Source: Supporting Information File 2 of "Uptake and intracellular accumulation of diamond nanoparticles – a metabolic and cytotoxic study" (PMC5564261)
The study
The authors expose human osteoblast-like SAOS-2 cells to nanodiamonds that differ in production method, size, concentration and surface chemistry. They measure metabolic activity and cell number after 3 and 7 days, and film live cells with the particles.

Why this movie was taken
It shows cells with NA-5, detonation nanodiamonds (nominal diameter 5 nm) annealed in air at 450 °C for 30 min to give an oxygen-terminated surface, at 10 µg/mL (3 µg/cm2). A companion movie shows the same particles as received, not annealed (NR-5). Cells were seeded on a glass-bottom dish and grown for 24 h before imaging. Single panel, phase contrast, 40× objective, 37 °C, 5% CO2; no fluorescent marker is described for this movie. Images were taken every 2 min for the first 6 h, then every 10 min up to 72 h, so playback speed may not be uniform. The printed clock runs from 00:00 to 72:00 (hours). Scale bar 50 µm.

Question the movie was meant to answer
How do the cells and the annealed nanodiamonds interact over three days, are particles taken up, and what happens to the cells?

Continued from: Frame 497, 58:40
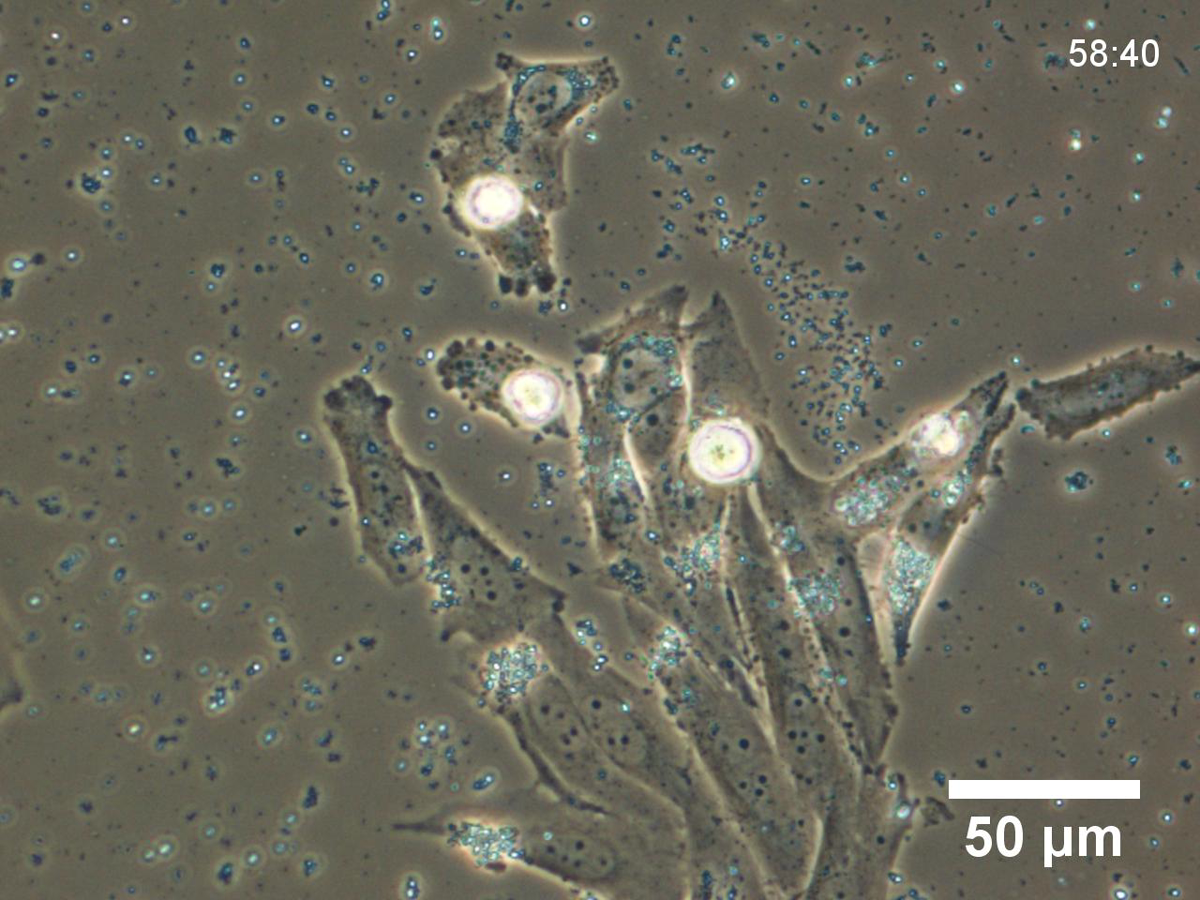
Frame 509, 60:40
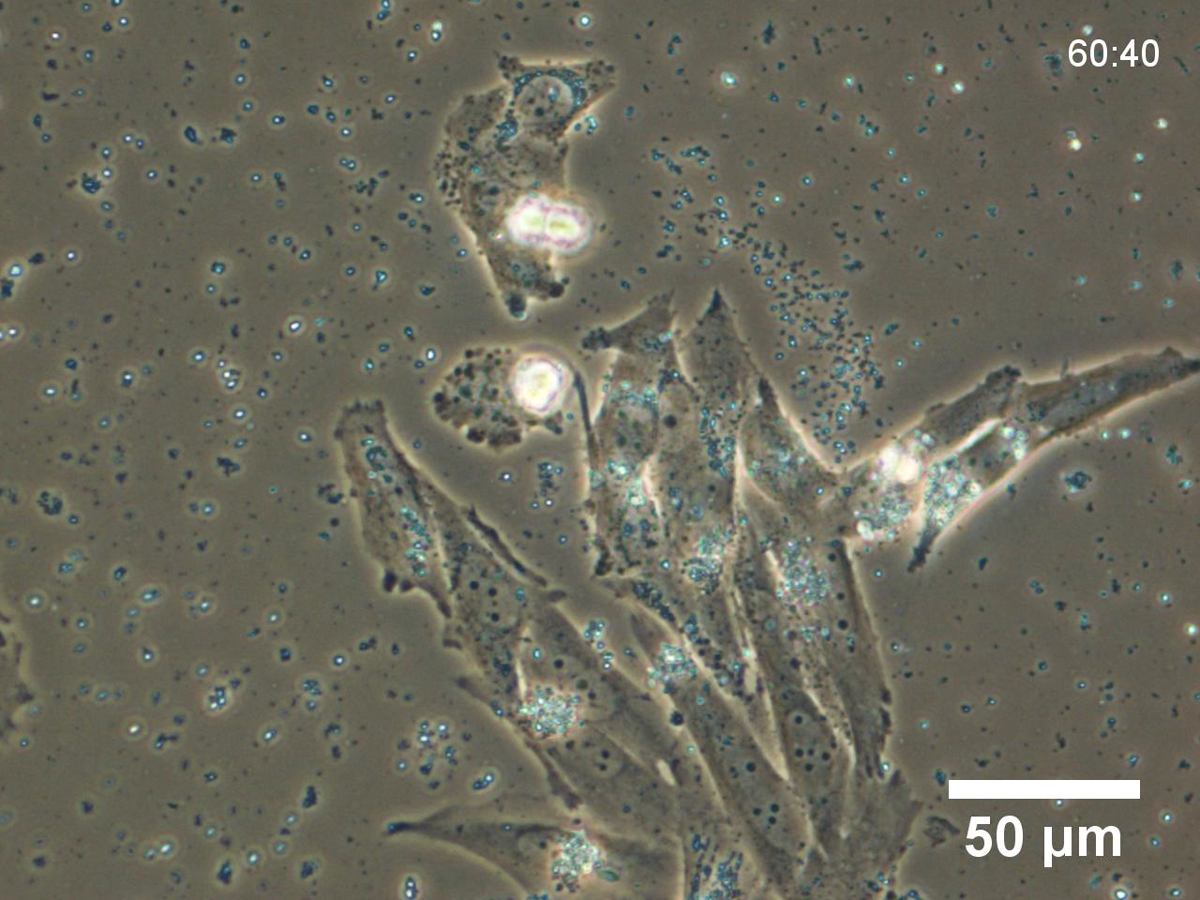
The central sphere respreads, so it was alive rather than detaching. After more than five hours round, it lurches into a lopsided, elongated shape at 58:50–59:30, then loses its halo between 60:00 and 60:20 and becomes an angular, agglomerate-bearing cell at the cluster's edge. I can follow no furrow and only one clear product, so this could be a hidden division, mitotic exit without division (slippage) or non-mitotic rounding.

The top colony's refractile body looks two-lobed at 59:00, round at 59:40 and clearly two-lobed again by 60:20. A tumbling pair seen end-on explains this best, making furrow regression less likely; the probable sisters remain poorly attached more than four hours after pinching.

In the cluster's top cell, the nucleus slides roughly 10 µm and its surrounding grains follow. The loaded cell at the bottom carries its clump about 21 µm into the cluster while its tail tip stays put. Both fit particles held in perinuclear vesicles, though surface attachment is not excluded.

On the right, the old knot shifts toward a loaded cell body, still without proof of engulfment.

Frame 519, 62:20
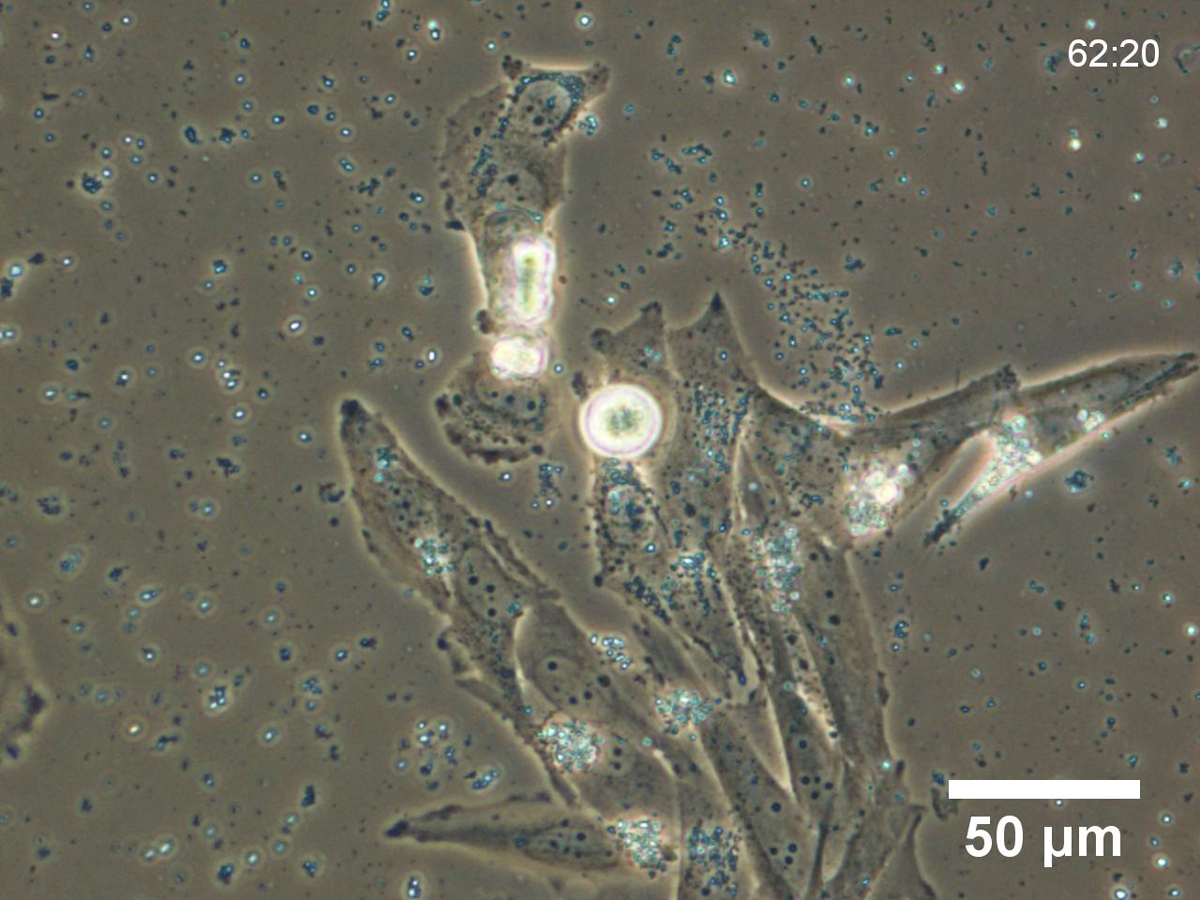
A particle-bearing cell at the cluster's upper edge rapidly rounds up, probably entering mitosis. It is flat at 61:10 and a haloed ball by 61:30, leaving a flat neighbour with a clear nucleus below. It stays a smooth sphere with coarse central contents, perhaps condensed chromatin mixed with agglomerates, but shows no plate or furrow. It lies near the recently respread cell, so re-rounding of that same cell is possible.

The top colony's bright pair turns again, appearing round at 61:50 and two-lobed by 62:00, which supports tumbling, weakly attached sisters. Below, the knobby cell flattens its marginal lumps and reveals its nucleus while the bright mass shifts to its upper edge, so the mass is still carried or loosely attached.

On the right, the old knot becomes hard to separate from a loaded cell's agglomerates, which fits engulfment or simple overlap. Its loaded neighbour narrows and brightens, suggesting contraction. At the bottom, the clump travels another 17 µm or so, now beyond a visible nucleus, so it no longer simply trails the nucleus.

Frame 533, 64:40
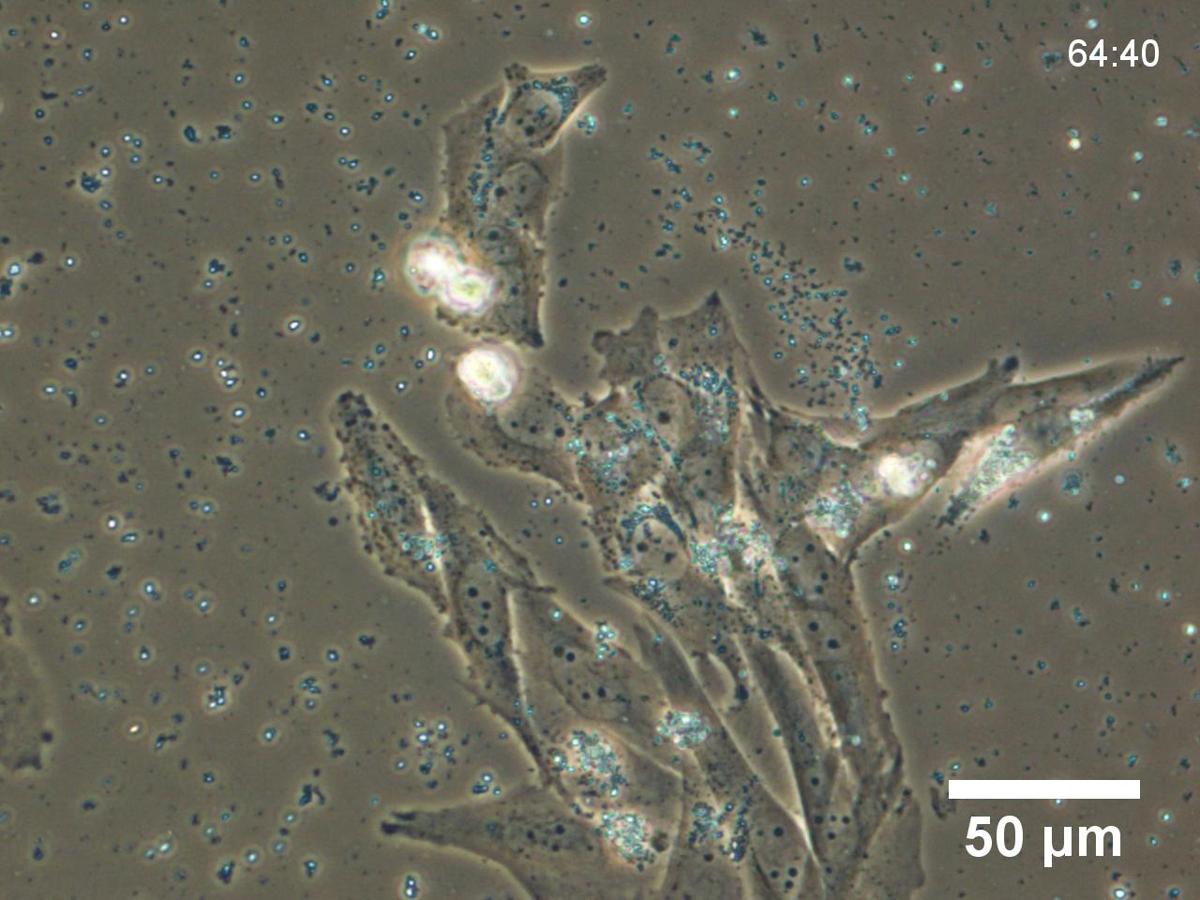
The haloed sphere was in mitosis and completes a quick division despite its particle load. Between 62:20 and 62:40, about an hour after rounding, it becomes two angular lobes, and by 63:10 both have lost most of their halo and flatten between the cluster and the knobby cell. Grains appear in both daughters, so this load is shared more evenly than in the division at 46:40, as expected for many dispersed vesicles rather than one clump.

Just below, grains gather into a dark crescent capping a clear nucleus by 64:20, further support for perinuclear endosomes or lysosomes. The knobby cell's dark knobs peak around 63:10, then shrink as it smooths and extends to join the daughters, so they were reversible and probably actin-driven rather than a sign of dying.

The top colony's pair keeps tumbling unspread. On the right, the old knot re-emerges as a compact bright body distinct from the agglomerates, leaving engulfment unresolved; its loaded neighbour widens again, so that contraction was temporary.

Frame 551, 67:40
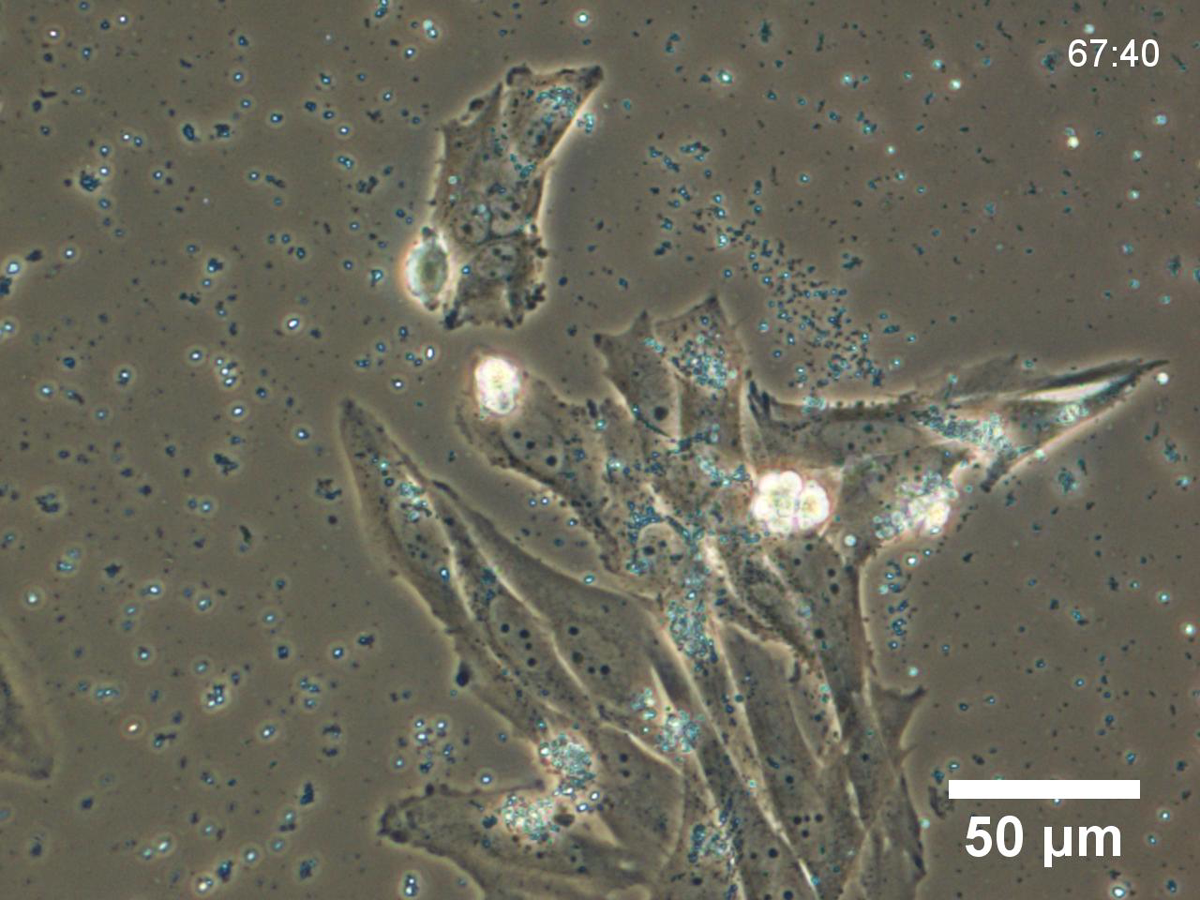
A cell where the cluster meets the right arm dies abruptly. It is still flat at 66:30, erupts into many phase-bright and translucent blebs by 66:40, and condenses by 67:40 into a compact, lobed, refractile mass. This violent multi-lobed blebbing fits apoptosis far better than mitotic rounding. Agglomerates lie on and beside its neighbours, so I cannot tell how much it carried, and similarly loaded cells nearby survive.

The top colony's sisters behave oppositely. The pair is two-lobed until about 66:00, shows a single round outline from 66:20, and by 67:40 this has become a dim, halo-rimmed oval beside flat, nucleated cells. One sister probably spread and the other is starting to, more than ten hours after pinching, unless the pair was again end-on and both are now settling; earlier doubts about their readhesion weaken, though the oval's fate is open.

The grain crescent still caps its nucleus after three hours, supporting stable perinuclear storage. At the bottom, the lower clump moves about 20 µm back toward the cell's broadening far end, suggesting another polarity reversal with the load carried along. The older bright knot now sits against agglomerates on the right, with engulfment still unproven.

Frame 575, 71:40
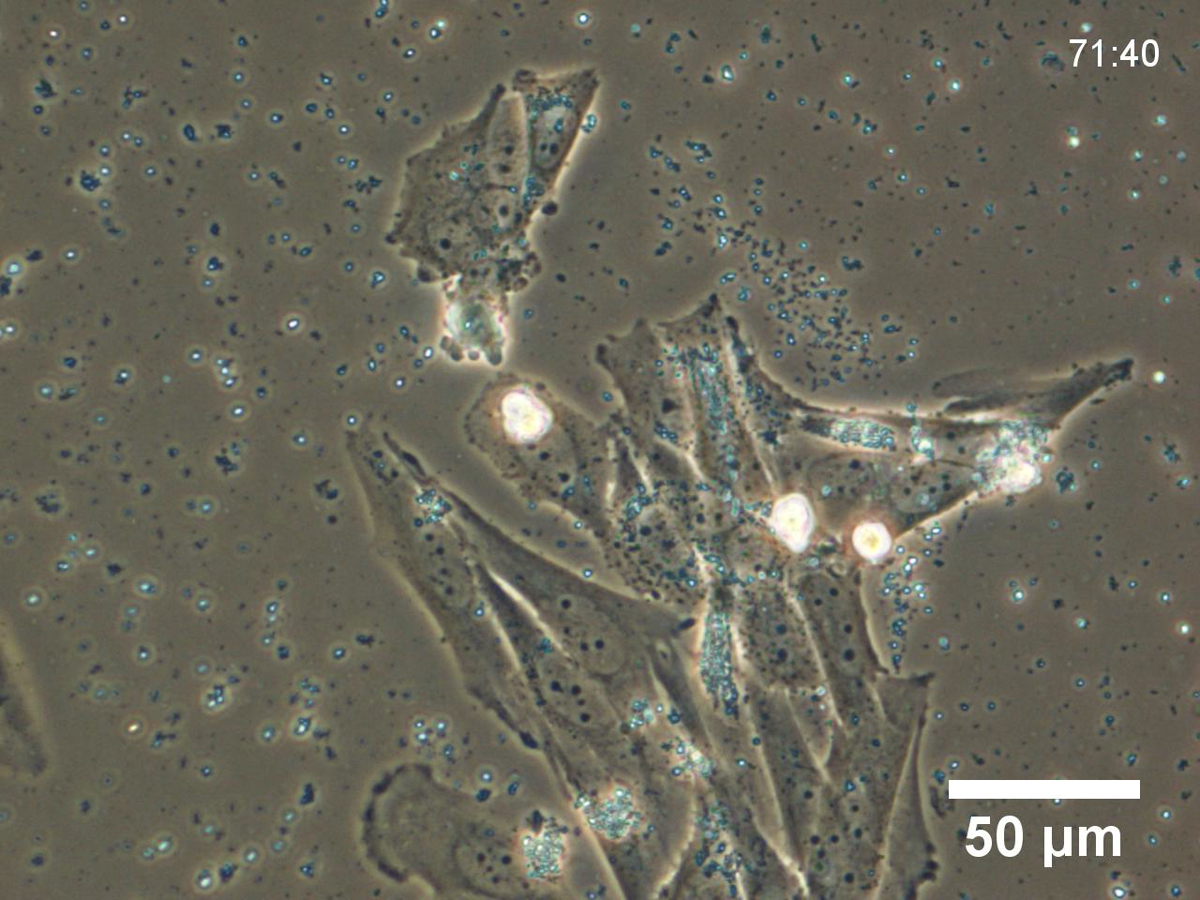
The dying cell breaks into separate bodies, completing the best-supported apoptosis of the film. By 68:20 its blebbed mass has split into a lobed body and a smooth sphere with small vesicles between them. They end roughly 20 µm apart, compact and unspread. A failed division is a weaker alternative, given the violent blebbing beforehand. Neighbours stay flat and nucleated.

In several narrow cells, agglomerates lie in long files that match the cell axis, and in the right arm a file slides almost 30 µm toward the cluster. This fits vesicles packed into tapering cytoplasm, supporting uptake without proving it. Another loaded cell travels outward with its agglomerates and the old bright knot together, so the knot is firmly attached or engulfed.

The top colony's oval becomes angular and knobby yet keeps its halo, so it is still adhering incompletely. At the bottom, the loaded cell spreads a broad, ruffled front with its clump behind the nucleus, confirming the polarity reversal. Late in the third day, heavily loaded cells remain motile.

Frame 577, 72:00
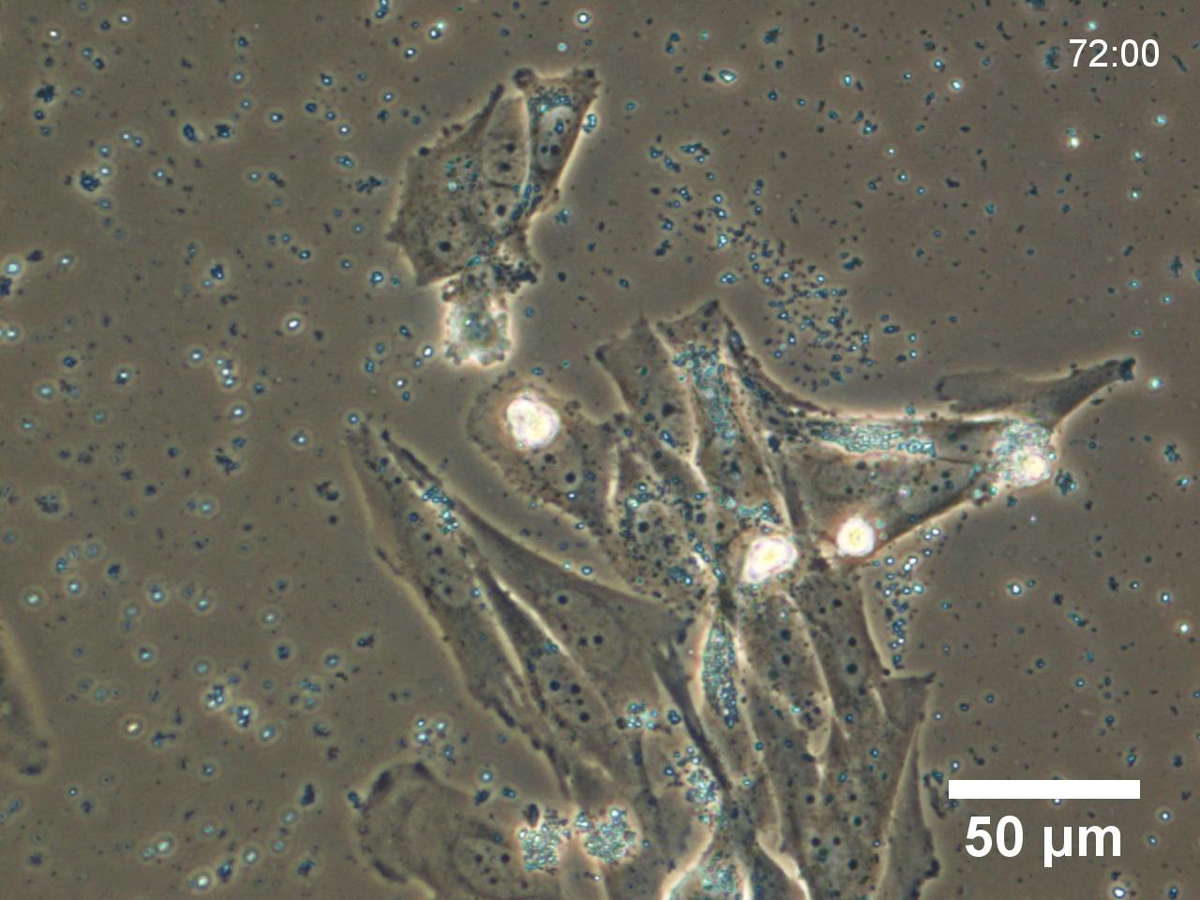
The culture ends the film still alive and moving, with dead remains riding over working cells. The lobed body from the recent apoptosis shifts roughly 12 µm overall, while the smooth sphere swings about 11 µm out and most of the way back; neither spreads, and the cells beneath stay flat and nucleated. This rocking supports loose apoptotic remains.

In the right arm, the compact agglomerate file lengthens to nearly twice its extent within the tapering cell, partly by joining a neighbouring patch, and a clump in a narrow cell on the left draws out into a file. Vesicles redistributing along the cytoplasm would explain both, though surface attachment remains possible. The old bright knot stays amid its carrier's agglomerates, its engulfment unproven. The top colony's late spreader remains haloed, so it is still incompletely adhered.

Over three days, the cells very probably took up these nanodiamonds, and loaded cells could still crawl and divide. Several cells died or stayed round unusually long, but without untreated cells here, neither can be blamed on the particles.

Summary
SAOS-2 cells adhere, crawl, divide and sweep up nanodiamond agglomerates that settle around them. Grains multiplied about tenfold on the glass by 02:00 and crowded the cells by 12:00. Ruffling and retracting membrane probably concentrated them, and endocytosis probably took them in, since loads later travelled with cells and encircled nuclei (57:30–58:00).

Division continued throughout, with well over ten cleavages visible: among them 02:48, 06:20, 09:20, 13:30, 21:30, 36:50, 44:10, 46:30, 48:10 and 62:40, several in visibly loaded cells. More cells fill the field at 72:00 than at 00:00, though some also crawled in. The weak step was often what followed division. The long-round cell's daughters (09:20), the left pair (21:30), one daughter of the upper-left division (about 32:10) and the top pair (55:50) stayed round for six to about fourteen hours. Several cells probably died by apoptosis, most convincingly the one that blebbed at 66:40 and separated into compact bodies by 68:20. At 72:00 these lay over flat, nucleated cells, while loaded cells were still changing shape and redistributing their agglomerates.

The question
The movie answers partly. Cells clearly gather and carry the agglomerates. Uptake is very probable: one clump stays with its cell through mitosis (46:00), grains ring but largely avoid a nucleus (58:00), cap another (64:20), and form files along cell axes (71:40–72:00). Phase contrast cannot prove that they are inside, and single 5 nm particles are invisible.

Loaded cells remain able to crawl and divide (44:10, 46:30, 48:10, 62:40), so the load is not uniformly lethal or blocking. Deaths begin at 36:50, 42:30 and 66:40. Delayed spreading involves a cell already round at 00:00, before most particles settled. In the companion film of untreated cells, round refractile cells and bright debris also appear, becoming more frequent as the culture grows almost confluent. In the NR-5 film, a small cluster is peppered with agglomerates by about 02:00 and draws into a loaded cord by 35:50. Different magnification and one small field per treatment prevent comparing rates, so neither toxicity nor an effect of annealing can be judged.

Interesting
Agglomerates can be inherited unequally. After the 46:30 division one daughter kept nearly the whole clump, whereas both daughters at 62:40 carried grains. Clump position relative to the division plane may set inheritance. I am confident of the unequal case, but not of the rule; uneven nanoparticle inheritance has been reported in other cells (PMC7671523). Lineage tracking with fluorescent nanodiamonds and a lysosome marker would test it.

A dense trail of fine grains beside the cluster, present at 25:20, persists to 72:00 roughly where cells lay at 00:00, while grains on cell-free glass fall to less than half their 12:00 number by about 34:00. Something holds the trail in place: cells may have shed particles there, or left matrix that captures them. Its persistence is clear, its cause a guess. Adding particles after removing cells, with fibronectin staining, would separate these.

Some cells complete cleavage yet take many hours to readhere, so prolonged rounding here often reflects poor post-mitotic adhesion rather than mitotic arrest. One central cell respread after more than five hours without a visible furrow, so slippage remains possible there. Histone and vinculin reporters, with untreated controls at this magnification, would tell.

